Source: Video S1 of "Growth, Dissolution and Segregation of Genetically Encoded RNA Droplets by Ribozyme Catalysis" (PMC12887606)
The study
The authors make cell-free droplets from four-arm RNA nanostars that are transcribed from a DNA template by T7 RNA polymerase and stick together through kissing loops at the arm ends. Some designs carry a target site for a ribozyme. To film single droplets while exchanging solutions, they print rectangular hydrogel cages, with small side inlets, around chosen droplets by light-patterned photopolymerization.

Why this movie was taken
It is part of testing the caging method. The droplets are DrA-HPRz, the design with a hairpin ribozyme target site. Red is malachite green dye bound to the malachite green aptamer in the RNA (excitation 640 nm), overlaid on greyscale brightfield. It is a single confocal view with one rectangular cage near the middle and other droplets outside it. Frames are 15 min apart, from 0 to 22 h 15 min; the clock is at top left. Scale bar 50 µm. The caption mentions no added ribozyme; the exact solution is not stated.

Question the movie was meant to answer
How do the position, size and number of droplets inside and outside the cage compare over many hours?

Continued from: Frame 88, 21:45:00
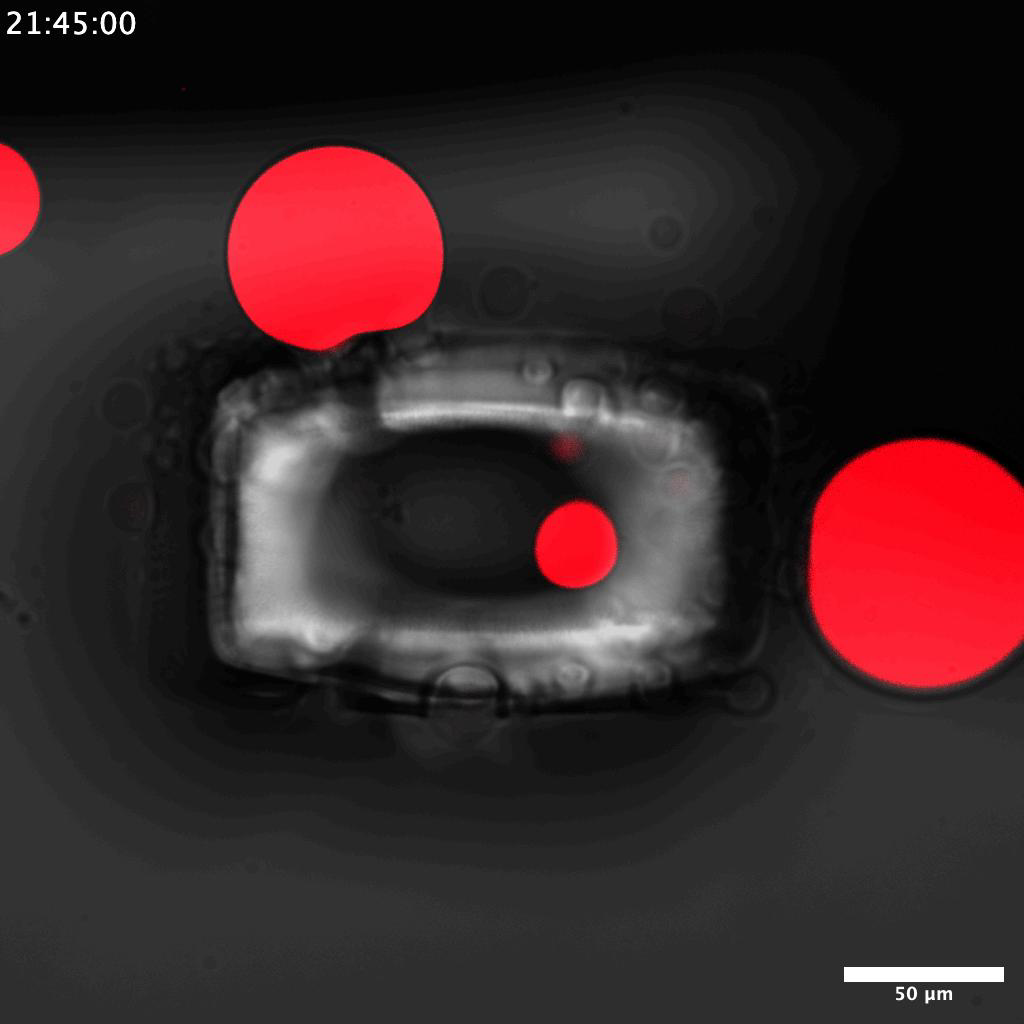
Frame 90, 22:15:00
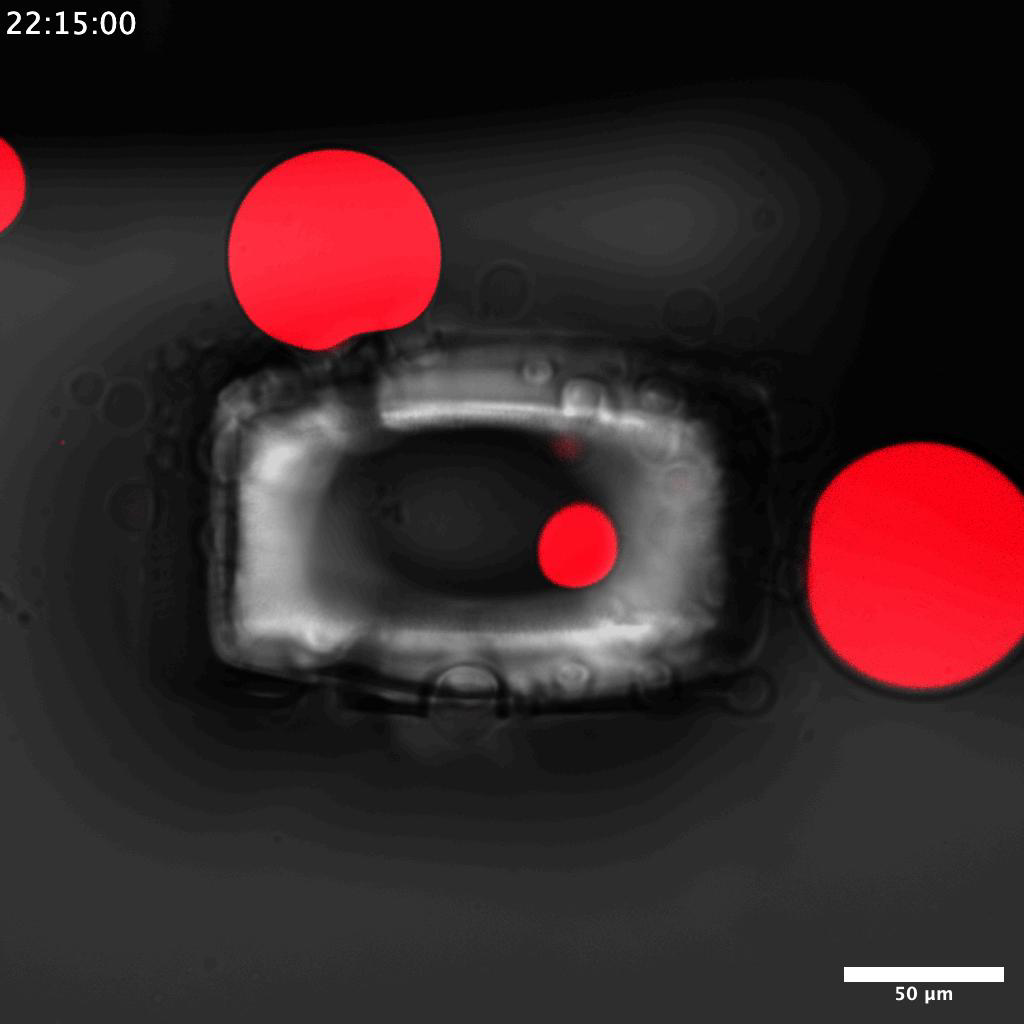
Flow outside the cage is weakening for the large droplet leaving at upper left, but it still carries smaller ones. The large droplet's edge recedes about 3 µm, then under 2 µm, and it drifts outward again, so the inward shift at 21:45 was only temporary. An unlit droplet about 10 µm wide sits above the cage, then beyond the bean, then beside the left wall. If it is one droplet, it covers over 200 µm in half an hour without fusing.

The bean and right-hand droplet stay put, and the caged droplet holds its place relative to the walls at about 25 by 27 µm. All three lose a similar 0.6–0.9 µm in half an hour despite their very different sizes, and the caged droplet's rim softens, so focus or dimming under the shadow explains this step better than RNA loss.

Over 22 hours, droplets outside arrived, left and merged into bodies over 65 µm wide, while the cage kept one large droplet in place, probably by blocking flow and partners.

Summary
These membrane-free droplets are RNA nanostars joined by reversible kissing loops. The network holds together, yet can probably flow as loops break and re-pair. Malachite green reports folded RNA in the focal plane.

At 00:00 droplets up to about 30 µm wide lay outside the cage, and one of 28 by 31 µm lay inside with smaller neighbours. By 03:00 flow or convection had carried free droplets into clusters, and one fused body had already passed below the cage from 01:30. From 03:00 to 05:30 they coalesced into branched networks, contacts forming faster than shapes relaxed. From 06:45 surface tension dominated. The body pinned at the cage corner shortened from 143 µm to 67 µm. The network on the right lost its waist by 12:45, rounded, and took in another neighbour by 18:00. This slowness suggests a very viscous liquid, as reported for a related kissing-loop design [PMC11289419].

The caged droplet rounded early, fused with nothing visible, and ended at 25 by 27 µm. It and the cage shifted about 28 µm together, consistent with stage drift.

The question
The movie answers clearly for position and qualitatively for size, but only partly for number. Inside, the large droplet kept its place to within about 2 µm of the walls and stayed single; its section narrowed from about 30 to 26 µm, at least partly because focus moved (00:30, 05:15, 22:15). Outside, many small droplets gave way to networks (05:15), then to three large bodies in view, two of them over 65 µm wide (16:30, 22:15).

Counts are uncertain: lit bodies in the whole view rise to roughly 37 at 01:30 and end at 4, but unlit droplets lie outside the section, the caged neighbours dim, and outside droplets cross the field edge, so lower numbers reflect departure and focus as well as fusion. Droplets on the outer walls also stay put, so gel adhesion may help hold the caged one. This is one cage.

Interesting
First, the pinned body keeps a dent at the cage corner from 09:45 to 22:15 while its free surface rounds. RNA may wet or anchor to the gel, or simply press against it (moderately sure). Test with z-stacks, altered gel chemistry and photobleaching recovery beside the contact.

Second, contact often fails to cause fusion. One droplet waited beside the branched body until about 06:00; others touched and left. A slowly draining solution film or few free kissing loops could delay joining, though depth offsets may mimic contact (moderately sure). Test by pushing droplets together with tweezers in 3D while varying magnesium or loop sequence.

Third, the caged droplet's section area falls by about a quarter after 03:00, and its small neighbours dim. Focus drift explains at least part of this (moderately sure): at 05:30 section and neighbours drop together in one step, and by 16:30 both partly recover. The droplet shows no hollowing or strong dimming, unlike the caged droplet in the study's movie with added hairpin ribozyme, so rapid cleavage is unlikely. Slow RNA hydrolysis, compaction or bleaching could still contribute (low confidence). Test with timed z-stacks, a covalent RNA label, reduced illumination and gels of recovered RNA.

